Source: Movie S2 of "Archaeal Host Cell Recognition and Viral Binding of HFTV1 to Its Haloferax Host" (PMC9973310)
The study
The authors use the tailed virus HFTV1 and its host, the salt-loving archaeon Haloferax gibbonsii LR2-5, to study how a virus recognises, attaches to and infects a euryarchaeal cell. They combine infectivity and adsorption assays, light and electron microscopy, and sequencing of host mutants.

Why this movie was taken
It is the no-virus control for a companion time-lapse of HFTV1-infected cells. Wild-type LR2-5 cells, with no virus added, sit on an agarose pad with nutrients (Casamino Acids medium, 18% salt water) in a microscope heated to 45°C. Single-panel phase contrast at ×100 magnification; no fluorescent marker is used, and cells appear dark on a grey background. One frame every 15 minutes, 63 frames. The clock at top left (hours:minutes) runs from 01:00 to 16:30; the caption calls it time postinfection, although these cells are not infected. Scale bar 5 µm.

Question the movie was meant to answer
How do the number, size, shape and integrity of uninfected cells behave over time under these imaging conditions, as a baseline for comparison with infected cells?

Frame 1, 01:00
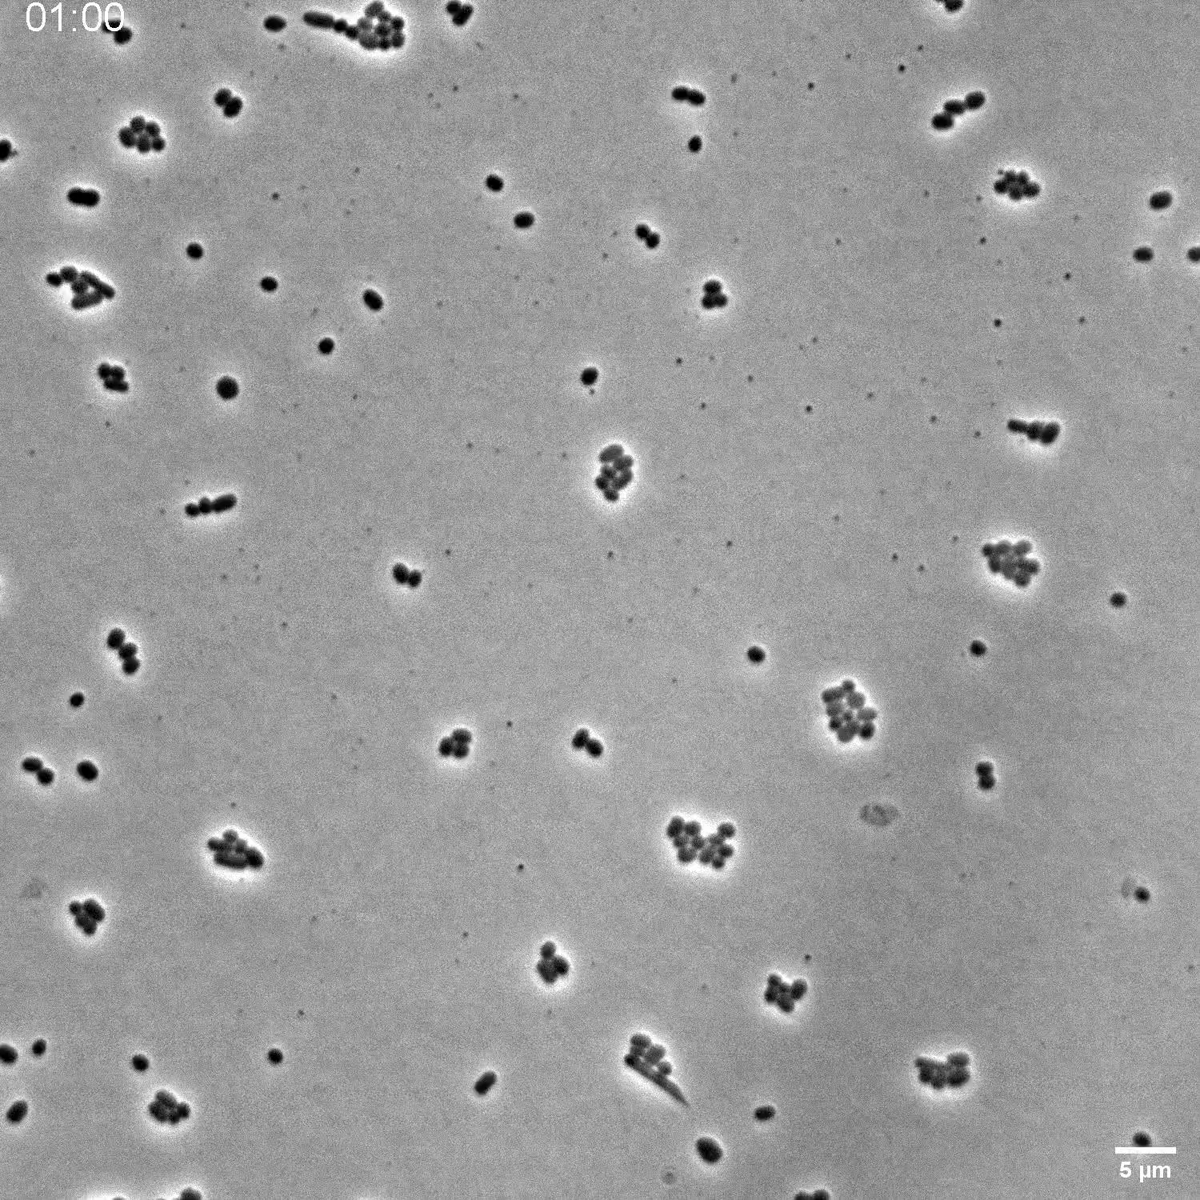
These are cells of *Haloferax gibbonsii* LR2-5, a salt-loving archaeon. From work on haloarchaea, each cell is a single membrane wrapped in an S-layer, a lattice of glycoprotein with no peptidoglycan beneath it. The cytoplasm balances the brine outside with concentrated potassium, and the proteins and S-layer depend on high salt to stay intact. With so thin a wall, shape is flexible: related *Haloferax* species switch between rods and flattened discs, using tubulin-like CetZ proteins for shape and FtsZ1 and FtsZ2 for division. The virus HFTV1 attacks this same surface, so the control asks what growth, shape change and death look like without it.

At 01:00 the population is sparse and mostly intact. Dense cytoplasm makes the cells dark in phase contrast. Most are ovoids about 1–1.5 µm across, with a few rods and one tapered cell several micrometres long beside a cluster. Paired, waisted cells suggest division in progress or just completed. Flat clusters of roughly 4 to 15 cells probably arrived as aggregates or began growing before this frame, since an hour is too short for one cell to make a dozen. A few pale, low-contrast bodies are probably lysed ghosts, so some cell loss occurs even without virus.

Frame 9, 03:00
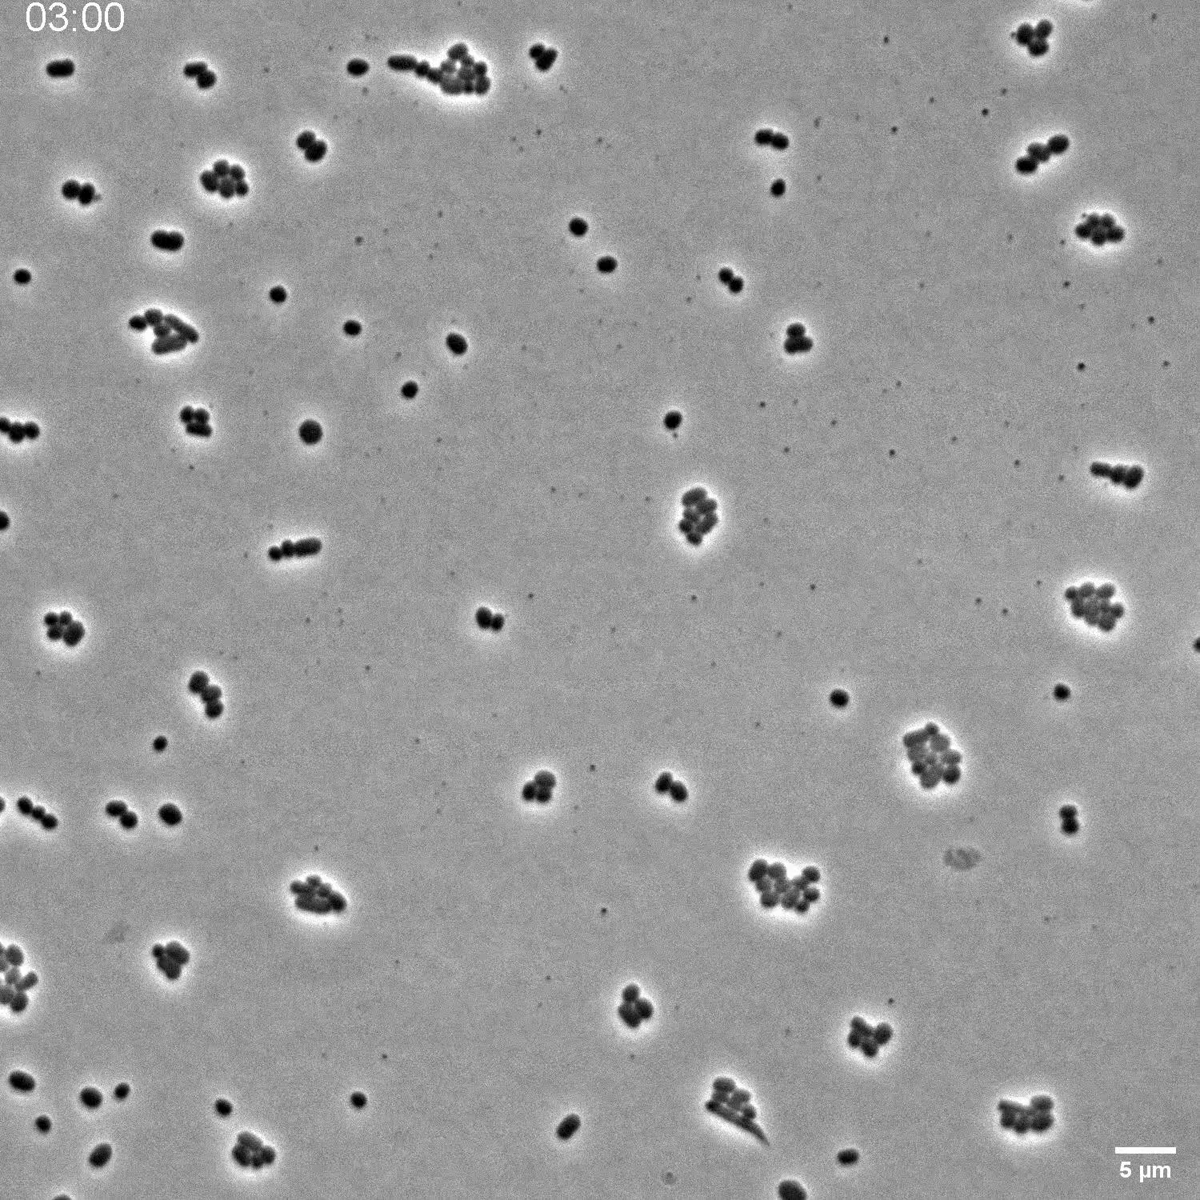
The cells survive these two hours in a lag that is only just ending. Cell area is flat during the first hour and rises by roughly 10% in the second, so biomass starts to accumulate before any clear completed division. The recognisable singles, pairs and clusters keep about the same cell number and arrangement. Paired cells stay paired, and the tapered cell keeps its shape. Everything shifts together, so this is stage or pad drift rather than swimming, and cells appearing at one edge are not offspring.

In liquid culture LR2-5 doubles in 3.5 h at best, and in 6.5 h in Casamino Acids medium at 37°C [PMC7921747], so a larger increase might be expected here. The cells are probably adjusting to the pad and its nutrients, though crowding, limited oxygen or stress from mounting could also hold them back. Such slow growth makes it more likely that the larger clusters arrived as aggregates.

The cells stay dark, so their envelopes are holding in dense cytoplasm, and I see no new lysis. The pale ghost persists nearly unchanged, consistent with cell remains from before filming.

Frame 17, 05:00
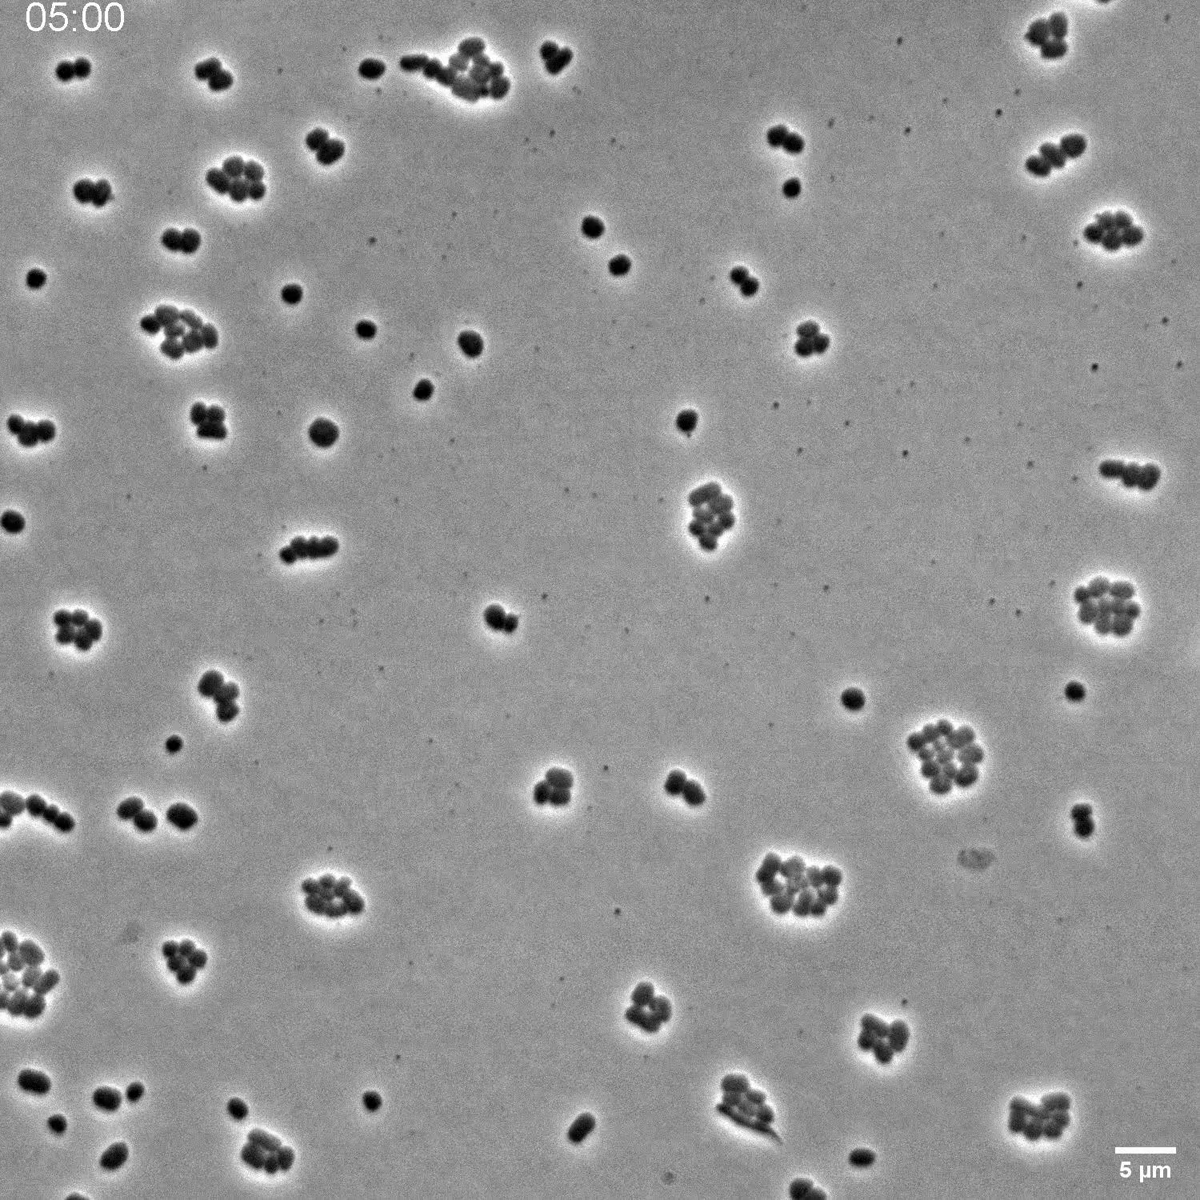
The population is leaving its lag: cells are now enlarging and dividing, though slowly and out of step. An isolated elongated cell near the upper left becomes two rounded cells with a gap between them, and another below it pinches at its middle into a waisted pair. In nearby clusters, rods are replaced by rows of rounder cells, so some of the new cells come from partitioning existing length as well as from new growth. Constriction here probably depends on FtsZ1 and FtsZ2, as in related *Haloferax*, but no marker shows that.

Daughters mostly stay in contact, and clusters spread as flat sheets, probably because the pad confines them. The larger ones round out and open small gaps as members push and rearrange. Many lone cells only swell slightly, and the tapered cell persists beside its cluster.

This recovery favours adaptation over crowding as the cause of the earlier pause. I see no new lysis; envelopes withstand both growth and constriction.

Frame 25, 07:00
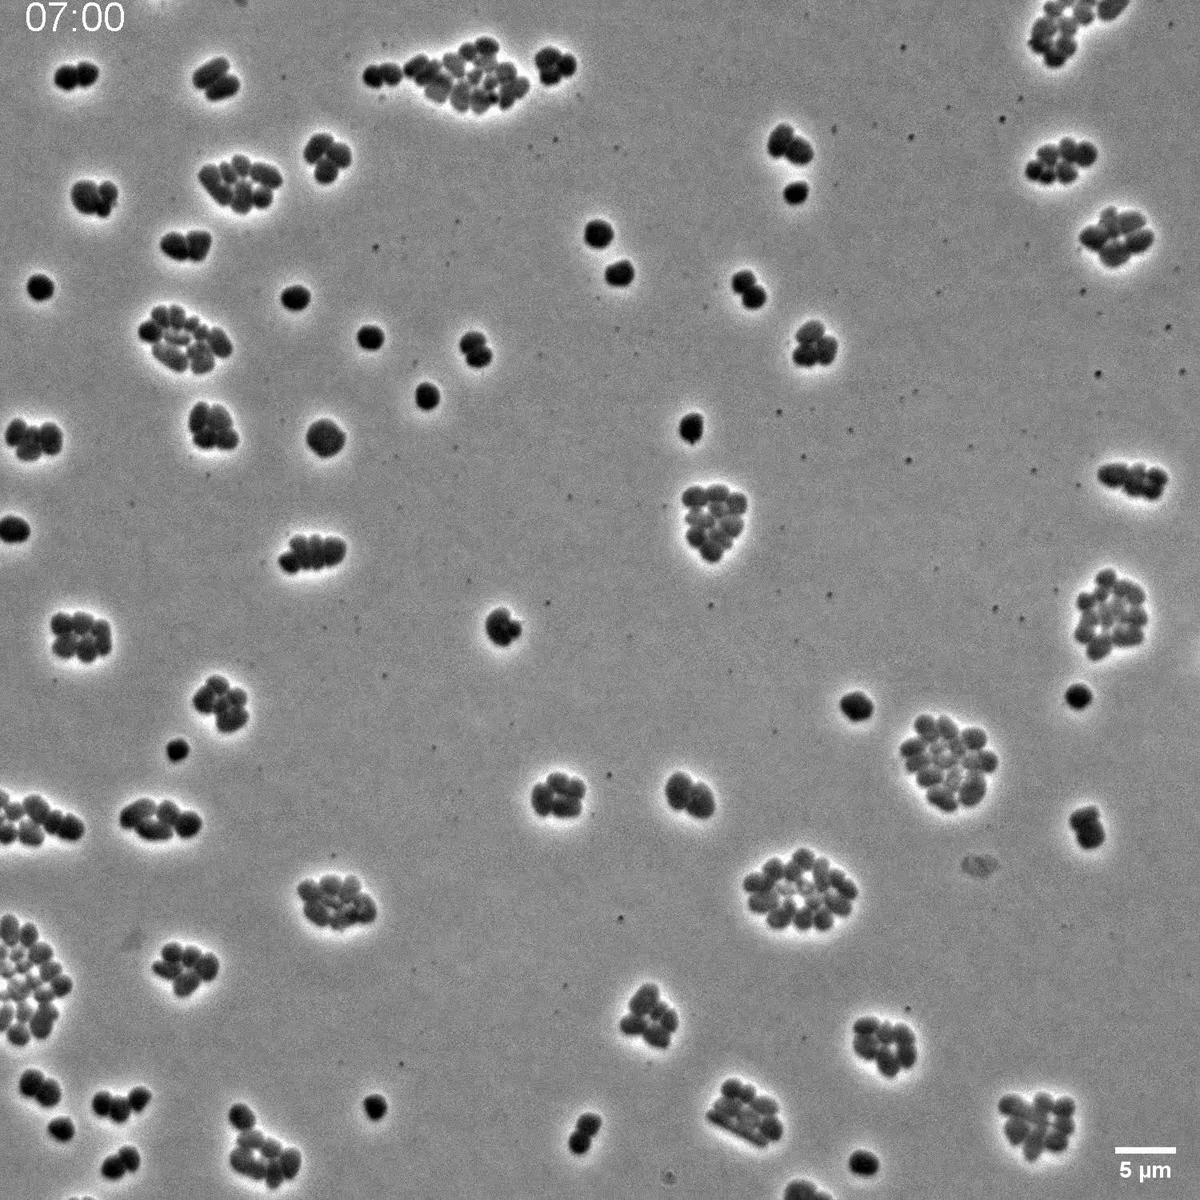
The cells are now growing steadily, isolated cells and clusters covering about 1.6 times more area than at 05:00, and they divide in more than one direction, which turns chains into flat sheets. A row of three cells near the upper right becomes a double row of six or seven: its members widen across the chain, and from about 06:00 split lengthwise to it, one after another. Probably the division plane follows each cell's newest long axis. Isolated cells divide too: one ovoid becomes a waisted pair, and a short rod near the bottom becomes two rounded cells.

Clusters also grow by contact. A lone cell divides around 05:45, and its daughters reach the neighbouring pair, forming one group.

The tapered cell loses its pointed tip by about 05:45 and becomes a blunt rod, showing that its envelope can be remodelled without rupture. Growth remains uneven: several lone cells only swell, and one large disc-like cell reaches about 3 µm undivided, perhaps delayed in division. I see no new lysis.

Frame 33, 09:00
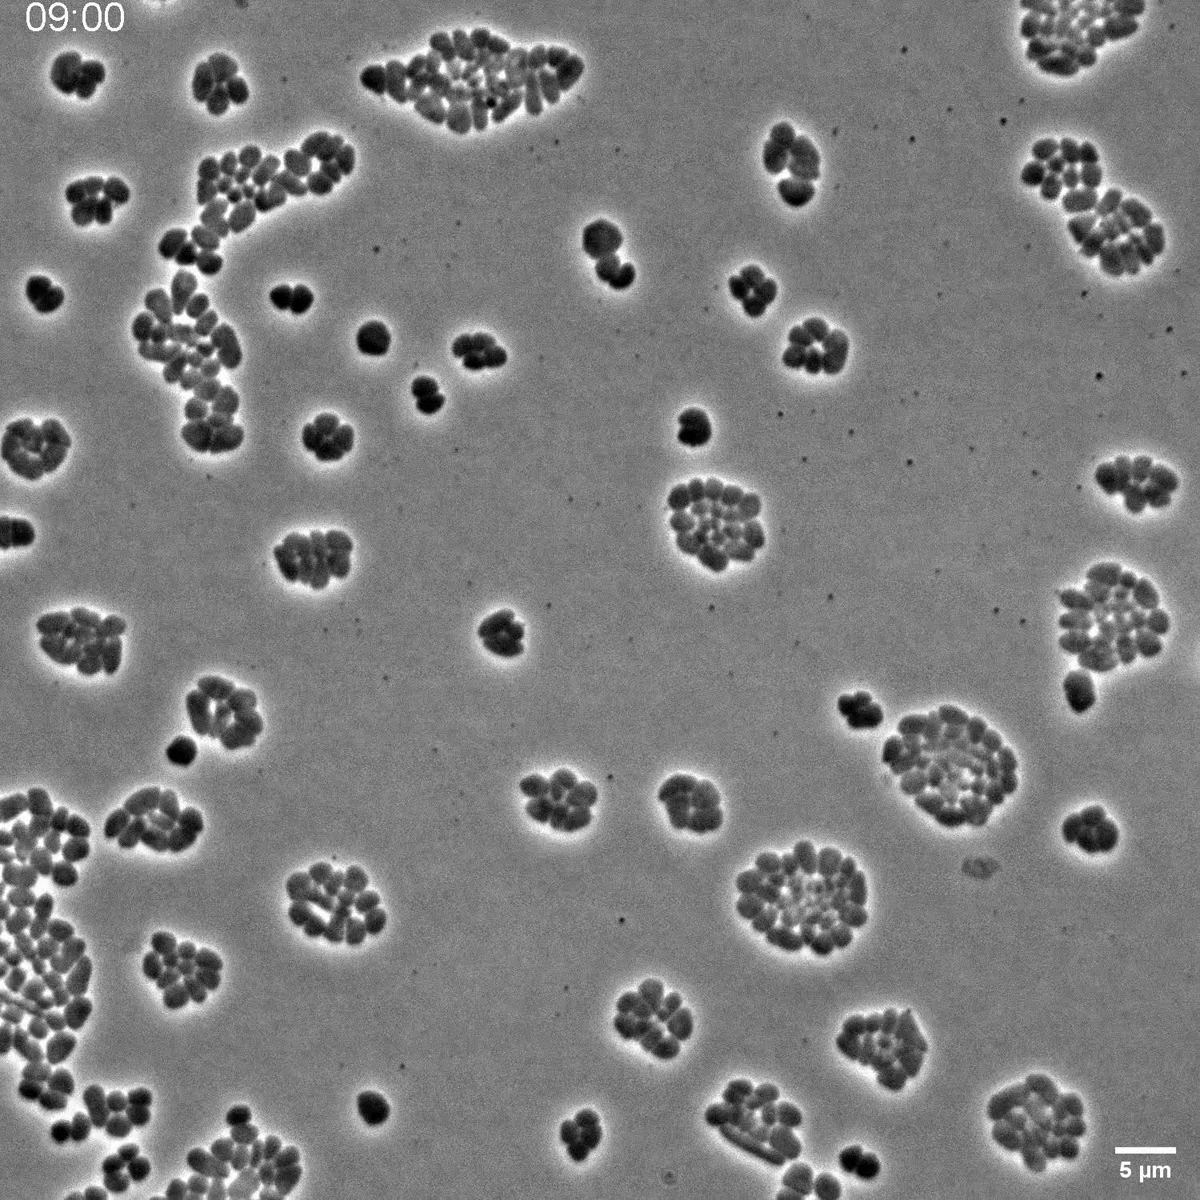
The population now grows at its fastest so far, isolated clusters covering about 1.8 times more area than at 07:00, and the large disc-like cell I suspected was delayed shows how such cells divide. At 07:30 a furrow cuts into it from one side, and by about 08:00 it has parted into two unequal halves. Those halves constrict in turn by 08:30, leaving a compact rosette of four or five cells by 09:00. The rosette therefore comes from quick successive divisions rather than one simultaneous fragmentation. Before dividing, the disc had probably kept adding cytoplasm, and perhaps genome copies (*Hfx. volcanii* carries about 20 [PMC11276520]), so its daughters could divide again almost at once. Another disc, in the upper middle, enlarges without dividing, as do a few lone cells.

Other cells follow the simpler route: a waisted pair becomes four cells, and lone ovoids become pairs. The long rod beside its cluster lengthens slightly but stays undivided.

Clusters now expand into one another. In the upper left, five neighbouring groups join into one branching sheet, their members staying separate cells. This is growth closing gaps, with no sign of swimming or cell fusion. I see no new lysis, even where cells press together.

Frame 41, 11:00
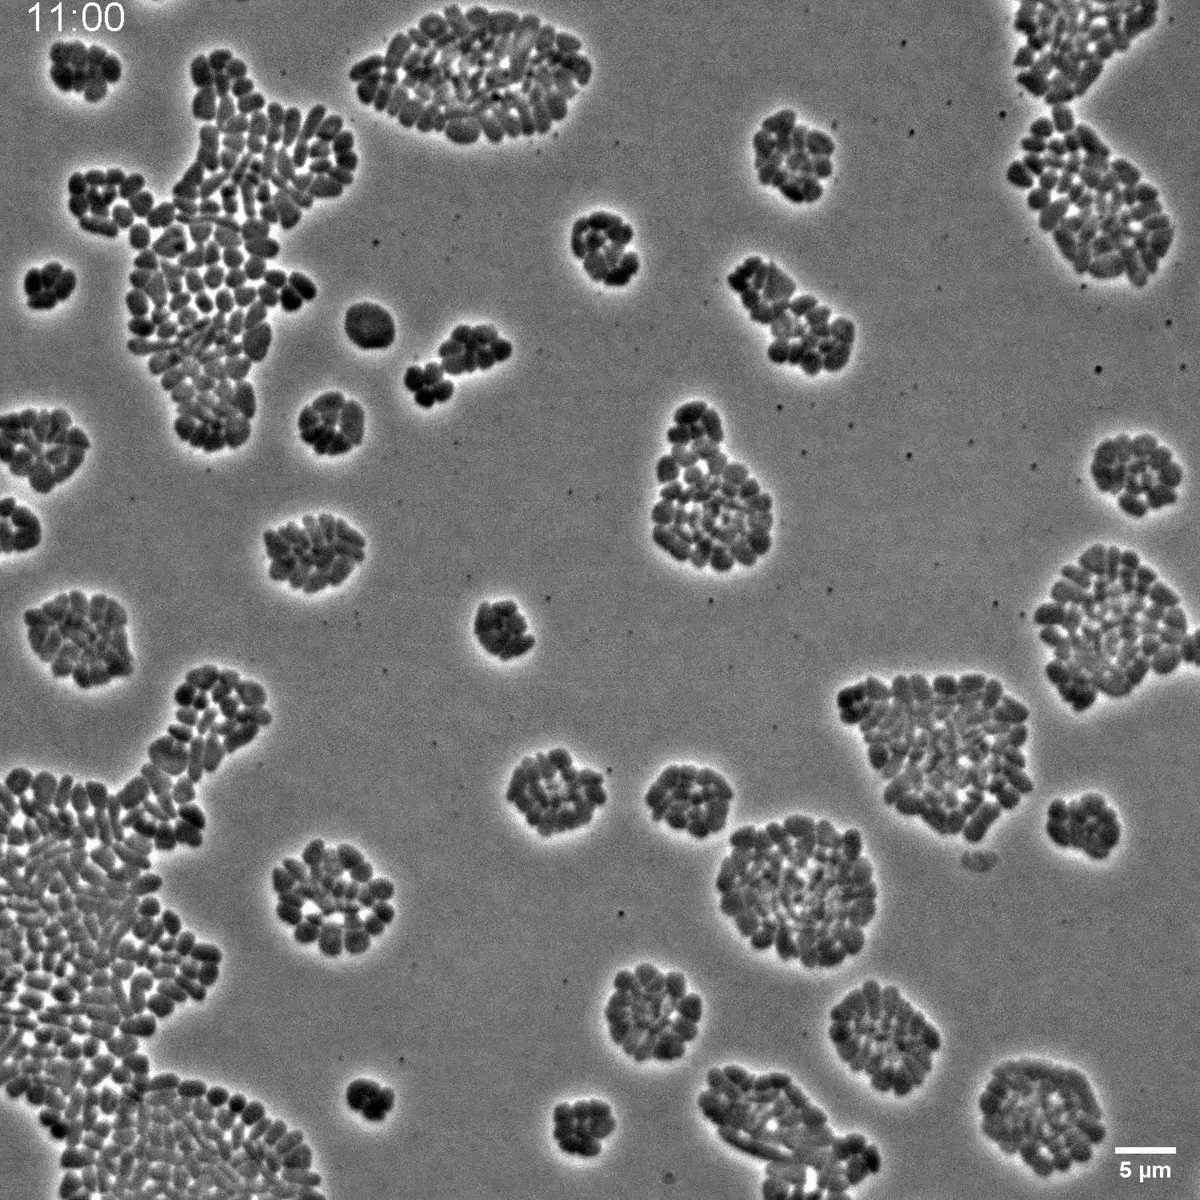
The population keeps up its fast growth. Isolated clusters cover about 1.7 times more area than at 09:00, while by rough count several have about doubled their cell number, for example from 7 to about 14 and from 9 to about 18, so the average cell is becoming smaller. That pace is at least as fast as LR2-5's best published liquid doubling, 3.5 h [PMC7921747], which further supports the early pause as a lag rather than a limit set by the pad.

The upper-middle disc that had only enlarged now divides. At 09:30 a furrow opens on the side facing its neighbour, runs into the cell as a slit and leaves it C-shaped by about 10:15–10:30; by 11:00 the C has broken into small cells joined to the neighbours. This is a second delayed division that starts from one side and proceeds stepwise.

One lone disc still resists: it widens smoothly from about 3 to 4 µm and doubles its area without a visible constriction, while nearby pairs become groups of four or more. Its growth keeps pace with the clusters, so the block is probably in placing or assembling the division machinery rather than in nutrition.

Within merged sheets, inner cells become narrower and often elongated, while rim cells stay plump and darker. Crowding probably squeezes the flexible envelopes, though division outpacing growth would also shrink them. The paler interiors may partly reflect phase optics. I see no new lysis, and the old ghost remains.

